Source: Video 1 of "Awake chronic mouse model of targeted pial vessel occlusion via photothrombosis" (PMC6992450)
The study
The authors set up a stroke model in awake, head-fixed adult wild-type C57Bl6 mice with a chronic cranial window over one hemisphere. Injected Rose Bengal is activated by a small 520-nm laser spot aimed at a distal surface branch of the middle cerebral artery, while blood flow is imaged.

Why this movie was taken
To show flow across the window during the procedure. Left: spatial laser speckle contrast (785-nm light; grey scale 0 to 0.3); lower contrast (darker) means faster flow, higher contrast (brighter) slower flow. Right: relative cerebral blood flow computed from it, normalized to baseline (1 = baseline; blue lower, red higher). Clock in minutes, -5 to 30; zero is presumably the start of photothrombosis, but this is not stated. Collateral branches were also targeted; segments when the mouse was moved for this were cut. The run is probably the "optimized" protocol (laser timing guided by live speckle images), though not stated outright. No scale bar; the target is not marked.

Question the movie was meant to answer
How does blood flow in surface vessels and surrounding cortex change, where and when, during photothrombosis?

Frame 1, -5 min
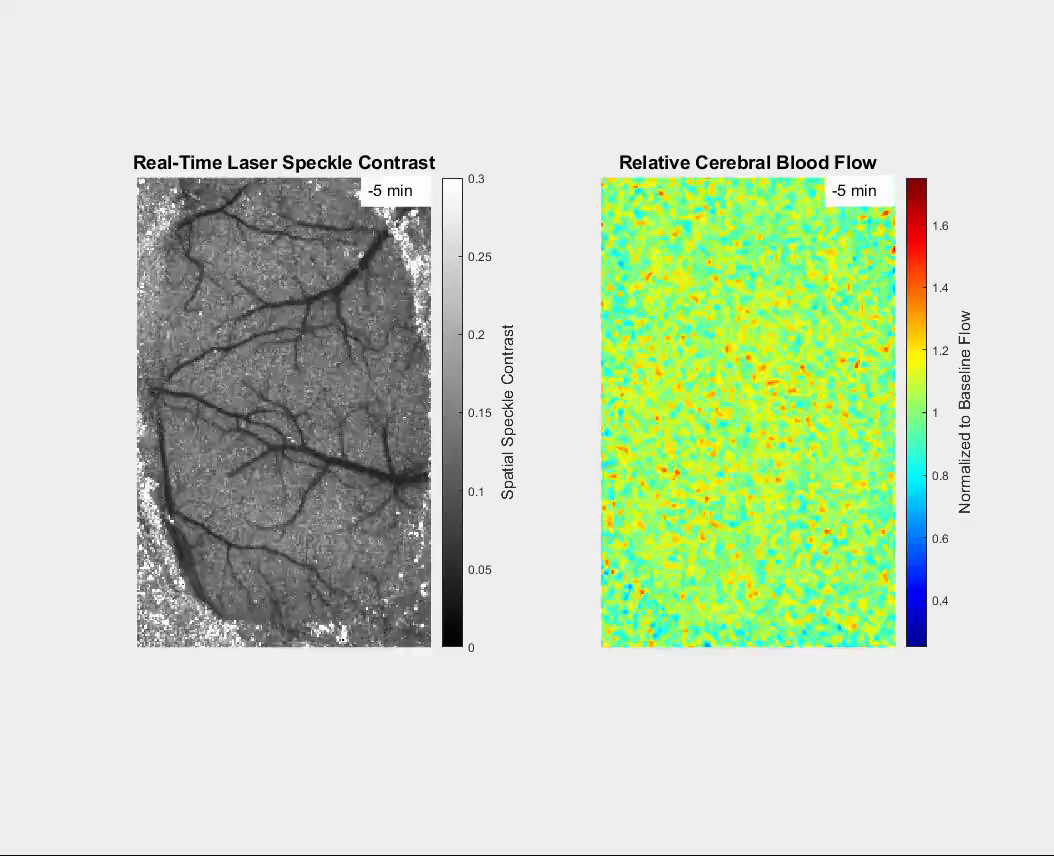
The awake mouse's cortex is at rest and fully perfused. Its surface is supplied by pial arteries, including distal middle cerebral artery branches, which send penetrating arterioles down into the capillary bed; pial veins drain the blood back. Neurons store almost no fuel, so they depend on this flow minute by minute. Pial arteries also connect through collaterals, known from other work to carry blood from neighbouring territories when a branch fails.

The experiment will test that reserve. Green light excites circulating Rose Bengal, which generates singlet oxygen; this injures endothelium locally, so platelets adhere and build a clot. The question is how far flow then falls downstream, and how well collaterals compensate.

For now, the large trunks and their fine branches all carry fast flow, showing low speckle contrast along unbroken lengths, while the tissue between them has the intermediate contrast of slower capillary perfusion. Speckle contrast alone does not securely separate arteries from veins. Relative flow sits near 1 throughout, and its fine-grained scatter follows neither vessels nor territories, so it is probably mostly measurement noise. No region is ischemic relative to baseline; the very high contrast at the window's margins probably reflects static bone or cement rather than stalled blood.

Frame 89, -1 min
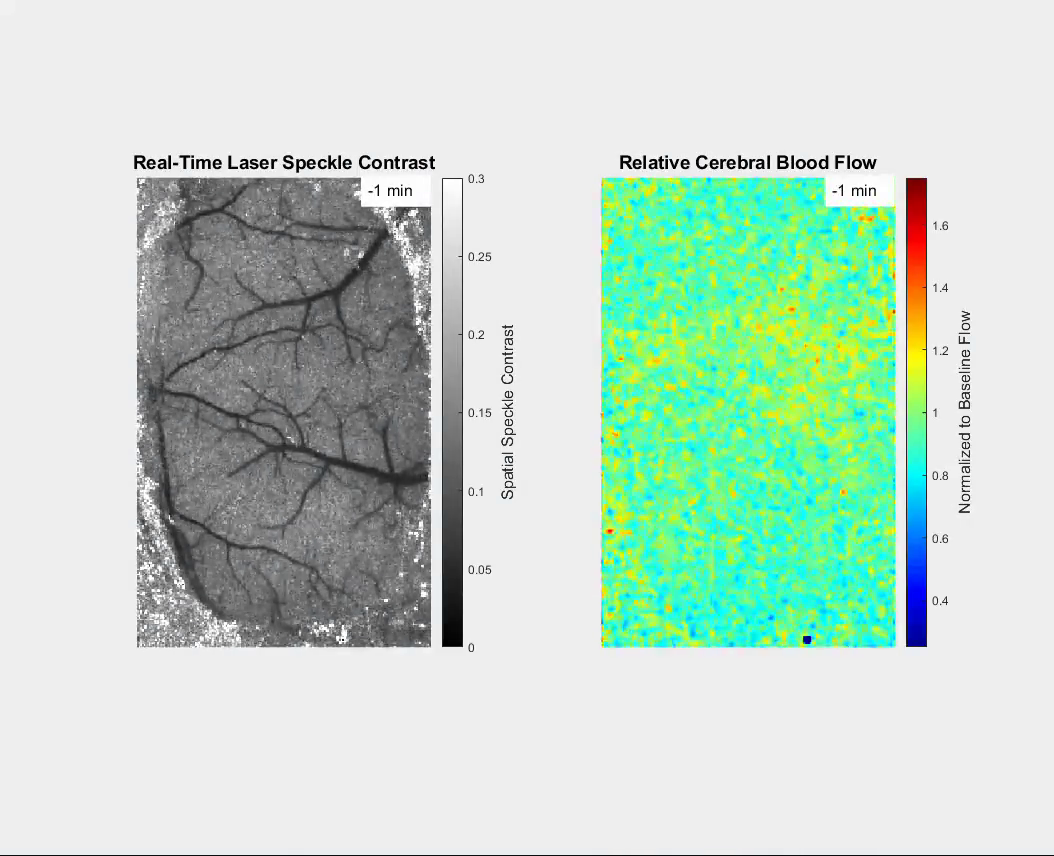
The cortex remains well perfused, but its baseline flow is fluctuating. Relative flow swings between roughly 0.9 and 1.1 across the whole window from one sample to the next, with no lasting trend. Around -4 and -3 min, perfusion also rose briefly at one edge of the window and then subsided. Cortex between the two largest trunks now sits slightly higher, near 1.0, than both flanks, near 0.93. These changes cover broad patches, so pixel noise alone is a poor explanation. In awake mice, whisking, movement and arousal are known to dilate arterioles through neuronal and neuromodulatory signals, and such swings probably contribute here, although slight head motion could mimic them.

No pial vessel has closed: every trunk and branch still carries fast flow, and no territory has dropped out downstream of one. The tiny, intermittent near-zero spot lies at the window's noisy margin and is probably an artifact. Ischemia will have to show up as a deeper, sustained fall that follows a vessel's territory.

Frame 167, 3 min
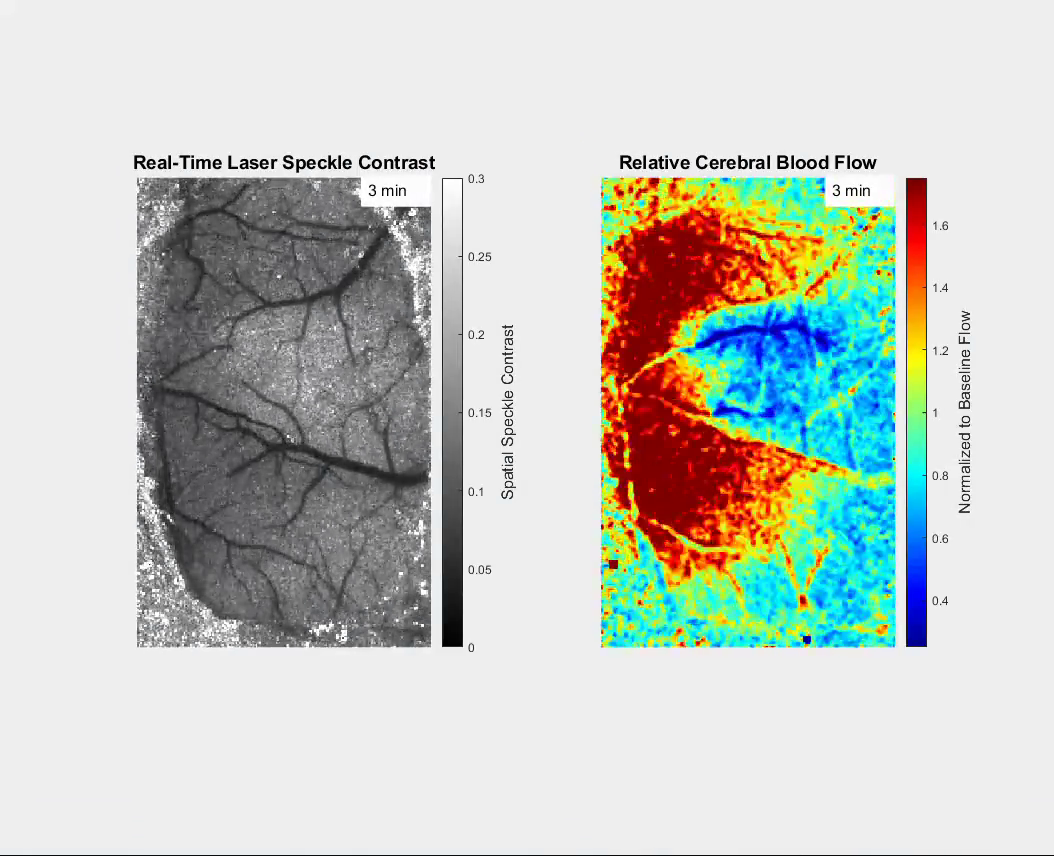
The targeted arterial branch, lying between the two largest trunks, is clotting, and its territory is becoming ischemic. Its flow weakens from about 1 min, returns near 2 min, then largely disappears by 3 min, probably as an unstable platelet plug loosens and re-forms. Its middle and distal stretches now vanish from the speckle image and surrounding tissue sits near 0.5-0.8, while its origin, at the shared root of the branches, still flows. Closure therefore probably lies along this branch, with the root upstream. Meanwhile, from 0 min, perfusion sagged gradually across the window to about 0.7-0.75, too widely for one branch to explain; a systemic or arousal change is possible.

At 2.8 min the core drops within seconds, and hyperemia appears beside the shared root. Over the next 30 s it spreads outward as a front through both flanks, passing 1.7, while the core stays low. Head motion would alter the whole window at once. The travelling front suggests a spreading depolarization, in which failing neurons and glia release potassium and glutamate; in rat photothrombosis the first such waves also leave the thrombotic core and bring hyperemia (PMC7812510). No electrical signal is recorded here, so this remains an inference.

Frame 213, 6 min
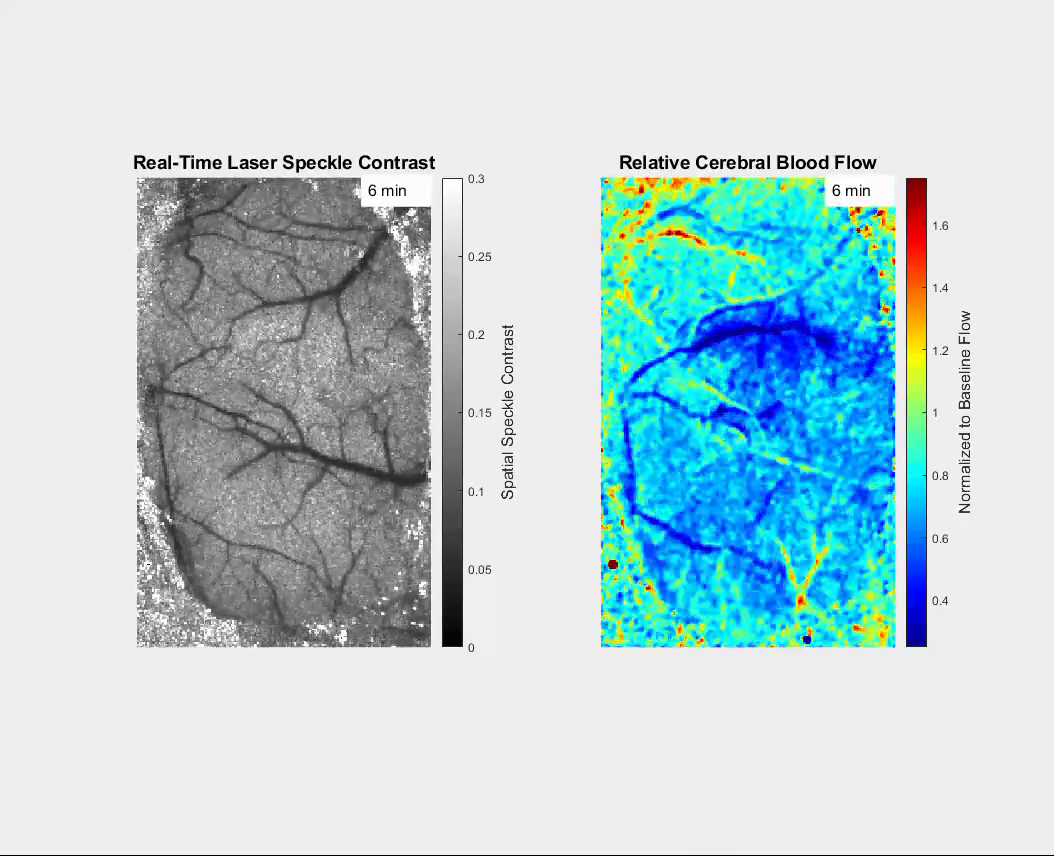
The ischemic core persists while waves of dilation, probably hyperemia from spreading depolarizations, sweep the surrounding cortex. The first front moved on through both flanks, leaving recovered tissue behind, and by 4 min hyperemia had also reached the cortex at the core's distal end, roughly 40 s after the surge beside the root. A second wave then rose around the root but travelled on mainly beyond the first trunk. Near 4.7 min the vessels shift and the flow pattern changes at once, probably a recording cut. Next, hyperemia filled the flank beyond the second trunk, then the root, then the flank beyond the first trunk, exceeding 1.7 each time while the core stayed low. Repeated waves fit neurons and glia still able to repolarize beside starved tissue; circling of the core is possible, but no path is resolved.

Between waves, tissue settles near 0.75-1, perhaps through post-depolarization constriction. In the last seconds it drops further, to about 0.7-0.85 in the flanks and 0.55 in the core. The shared root and neighbouring branches fall too, yet remain visible in speckle, suggesting slowed flow, not closure. A step this fast, everywhere at once, fits a brief pressure or imaging change better than clot extension.

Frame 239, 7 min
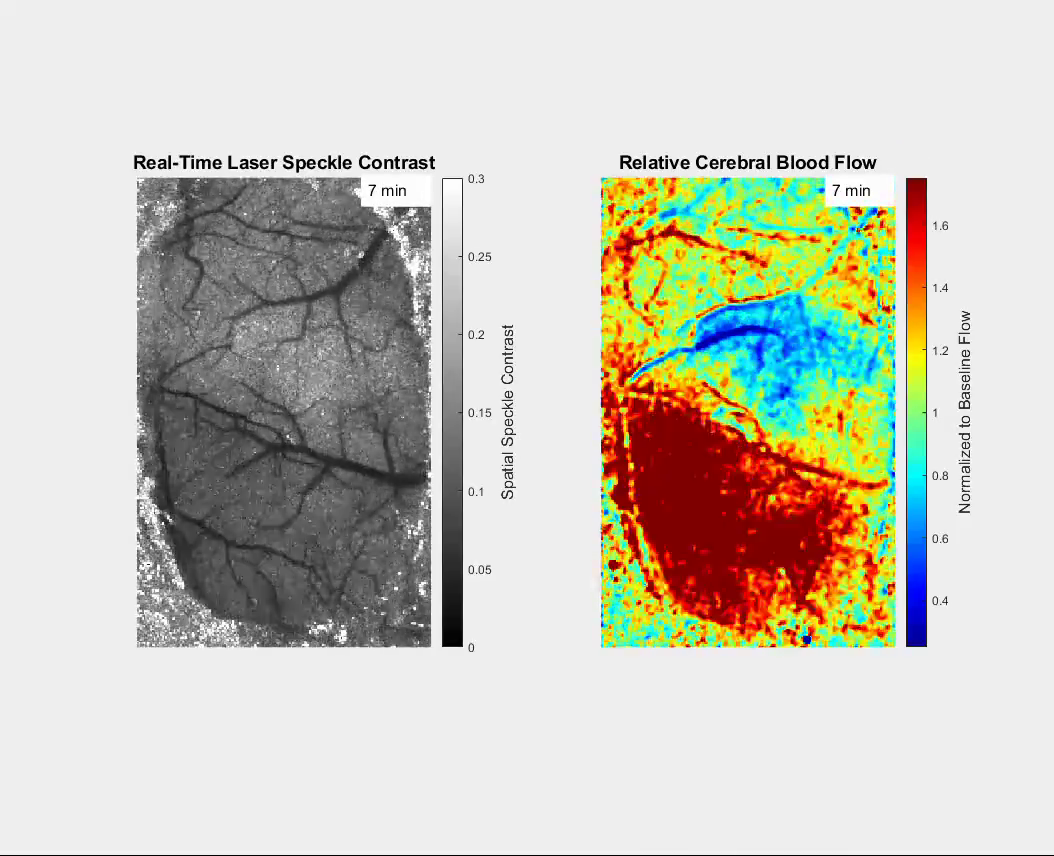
A new spreading depolarization has probably started at the edge of the ischemic core and run outward through the flank beyond the second large trunk. Its first sign was a loss of flow: a small patch of about 0.4-0.5 appeared on the core's trunk-facing border, then widened toward the trunk and faded. Starved tissue there probably constricts as potassium rises, the inverse coupling known from other ischemia studies. Better-perfused cortex then dilated, first along the trunk and near its distal end, later toward the shared root and far margin, now beyond 1.7. Tissue behind it has settled near 1.1, as expected of a travelling wave.

The shared root and neighbouring branches have rebounded, so their earlier slowing was reversible, weakening clot extension or collateral occlusion as the cause. The targeted branch stays near 0.3-0.4 and its core near 0.6-0.8, so occlusion persists. The opposite flank's milder rise suggests an added collateral, arousal or systemic contribution.

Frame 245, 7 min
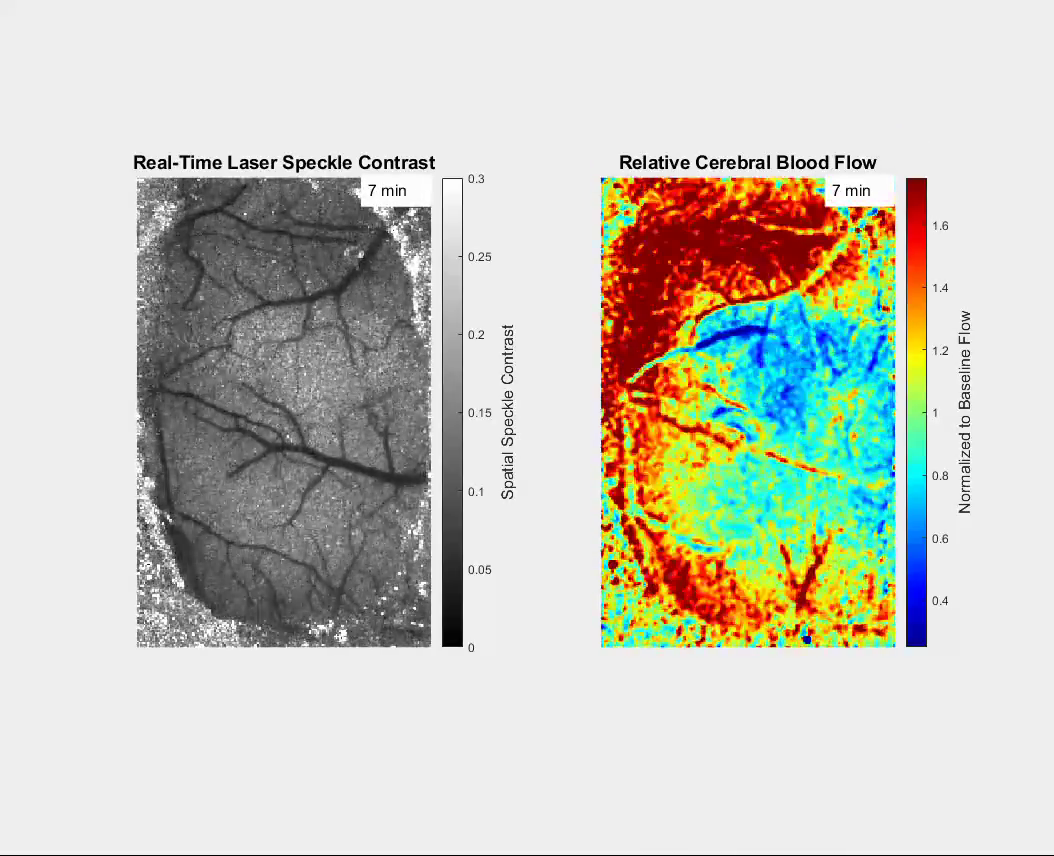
The depolarization wave has probably left the flank beyond the second trunk, and hyperemia has now engulfed the opposite flank. Vessels first relax back toward baseline in cortex nearest the core, while dilation persists toward the shared root and far margin. This order supports outward travel. Tissue behind it has settled near 0.8-1, possibly the start of the low-flow phase known after spreading depolarization.

As the first flank subsided, the core dipped to about 0.6, with its lowest parts near 0.45, and its low-flow fringe widened toward the first trunk. A hyperemic band then extended past the root, before flow across the opposite flank exceeded 1.7. The wave may be passing from one flank to the other around the root. However, the distal end also brightened early, and the final rise was abrupt and broad, so a separate wave or arousal remains possible. The vessels did not shift, which makes a recording cut unlikely here.

The core has recovered only to about 0.7, and the targeted branch stays below 0.4. Even strong dilation on both sides therefore leaves this territory underperfused.

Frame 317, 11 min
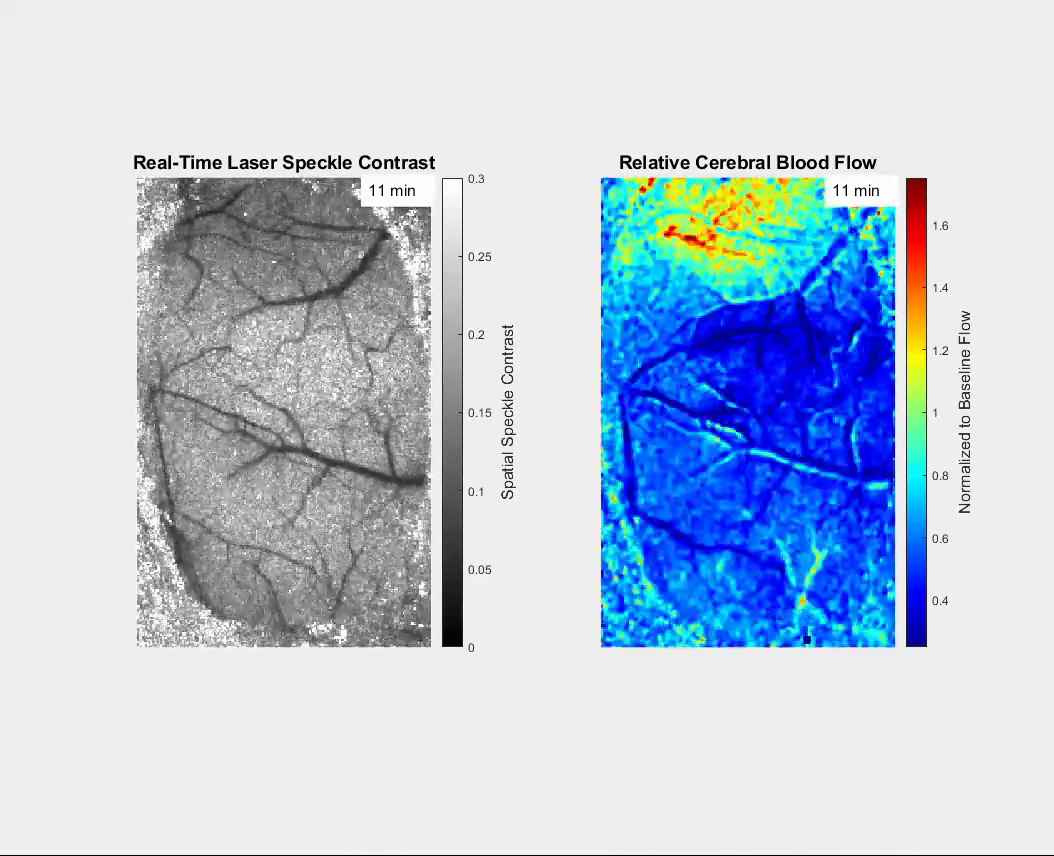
Recurring spreading depolarizations are probably passing the ischemic core in the same order. From about 8.3 min hyperemia starts between the core's distal end and the second trunk, crosses the flank beyond that trunk, reaches the root and then runs out through the opposite flank by about 9 min. At 10.1 min the next surge appears already formed in one step, with a slight vessel shift, so a recording cut probably hides its start; it again leads at the second-trunk flank, then the root, then the opposite flank. This ordered travel weakens arousal as the cause, but no wave is seen closing the loop past the core's distal end. Between surges tissue returns to about 0.7-1, while the core stays near 0.55-0.65. After 10 min a winding vessel and a side branch at the core's distal end stand out in speckle, possibly recruited collaterals.

In the last seconds flow drops by about a third everywhere at once: to about 0.4 in the core and 0.55 beyond the second trunk. Only cortex beyond the first trunk, where hyperemia is still leaving, stays near 1. Trunks remain visible. Speckle contrast also rises in the static margin, so part of this fall is probably an imaging change; a sudden pressure drop could add.

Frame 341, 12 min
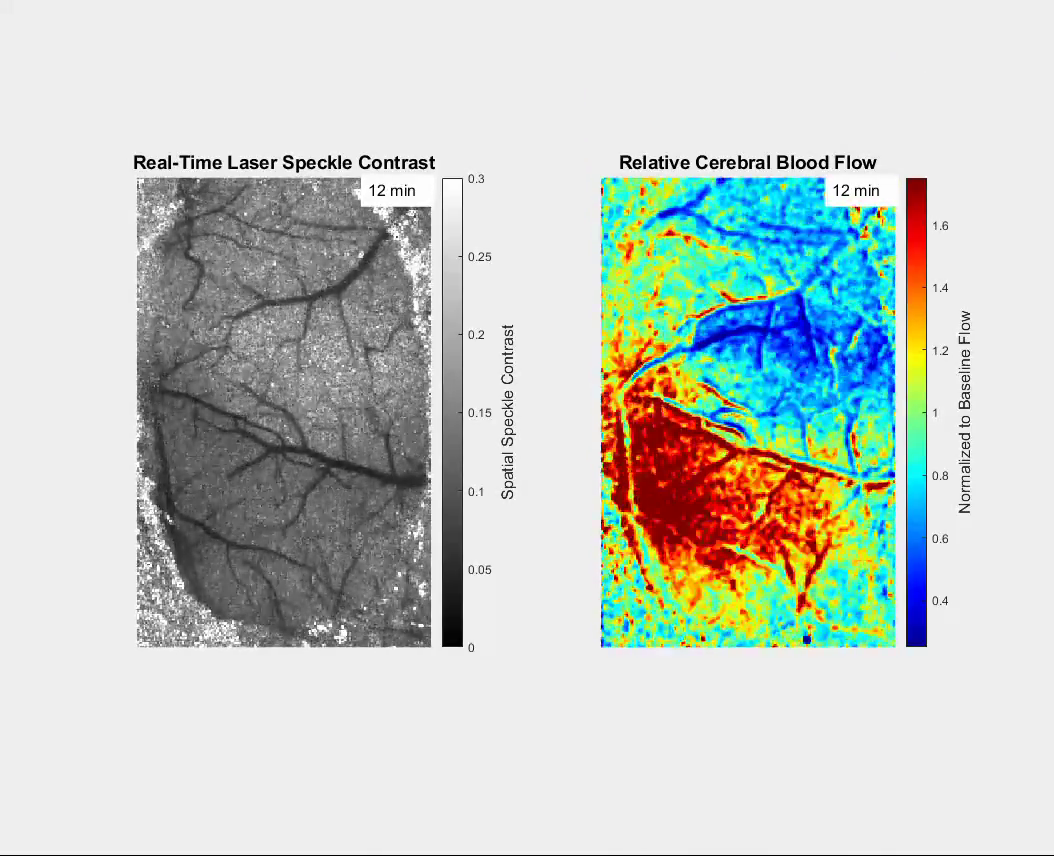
The wider cortex has regained its flow, and another spreading depolarization has probably crossed the flank beyond the second trunk. Most tissue recovered within seconds, from about 0.55 to 0.75-0.85, while hyperemia beyond the first trunk faded. The 11 min fall was therefore momentary, which rules against collateral occlusion or clot extension and leaves a brief pressure or imaging change.

After this lull, vessels dilated first alongside the second trunk, then across the flank toward the shared root, exceeding 1.7. This repeats the earlier order, although mild dilation now reaching the opposite flank near the root does not yet complete a loop around the core.

The core's second-trunk-facing fringe improved to about 0.8-0.9 as the flank dilated, suggesting partial collateral supply. The tissue nearest the first trunk stays at 0.4-0.6 and the targeted branch near 0.3, so the occlusion persists. Paired vessel edges indicate slight displacement, making exact flow within vessels less reliable.

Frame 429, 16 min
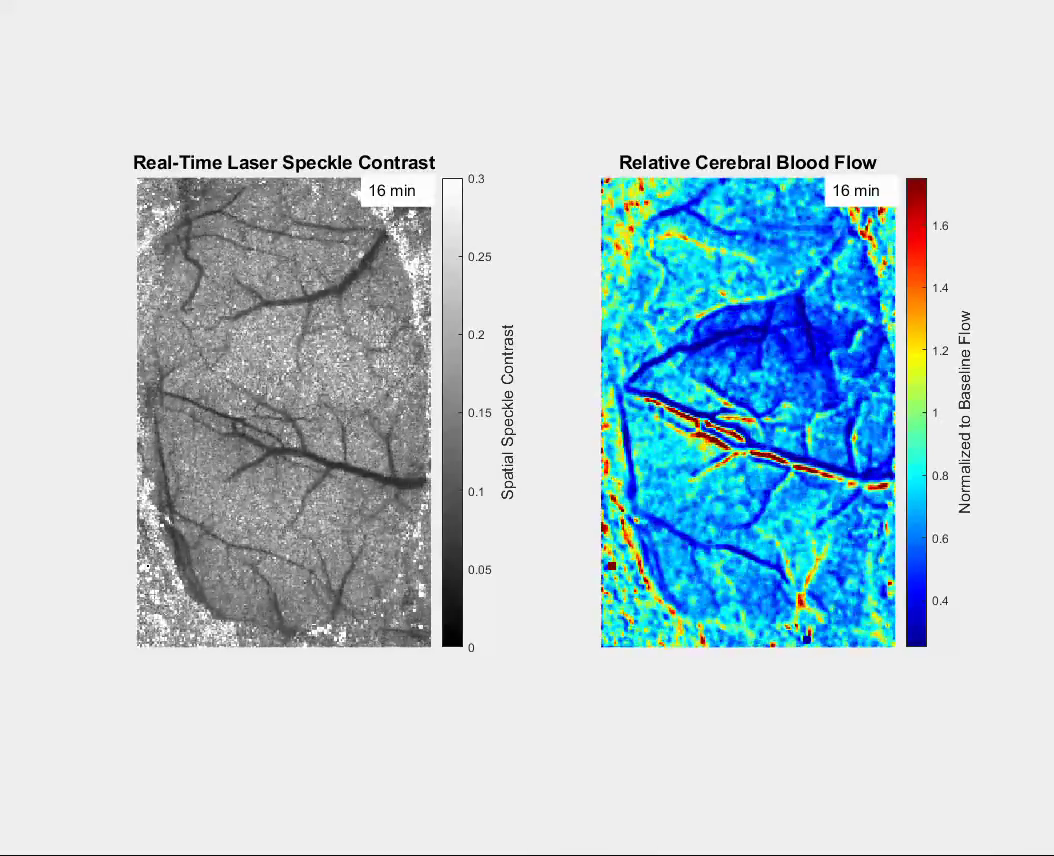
The ischemic core is deepening and spreading while the surrounding cortex goes quiet after two more hyperemic surges. The first completed the earlier sequence, leaving the second-trunk flank and running from the root out through the cortex beyond the first trunk, above 1.7, by 13 min. Near 13.5 min a vessel shift and a sudden pattern change suggest a recording cut, and the targeted branch refills along its length in two brief flashes. The next surge then runs the other way: it starts in mid and distal cortex beyond the first trunk, reaches the root, then crosses the second-trunk flank and leaves at its far margin by 14.7 min. This reversal argues against one wave circling steadily and favours separate spreading depolarizations.

From 15 min no further surge comes. Tissue across both flanks sits near 0.7-0.8, and arteries near the root look thinner in speckle. This suggests post-depolarization constriction, although a pressure drop or further collateral occlusion could contribute; displacement along the second trunk distorts flow there.

The core has sunk from about 0.63 to 0.55, with parts near 0.35, and tissue below 0.6 has spread from about a quarter to over two-fifths of the area between the trunks. Weakened collateral inflow probably explains this, but clot extension is possible.

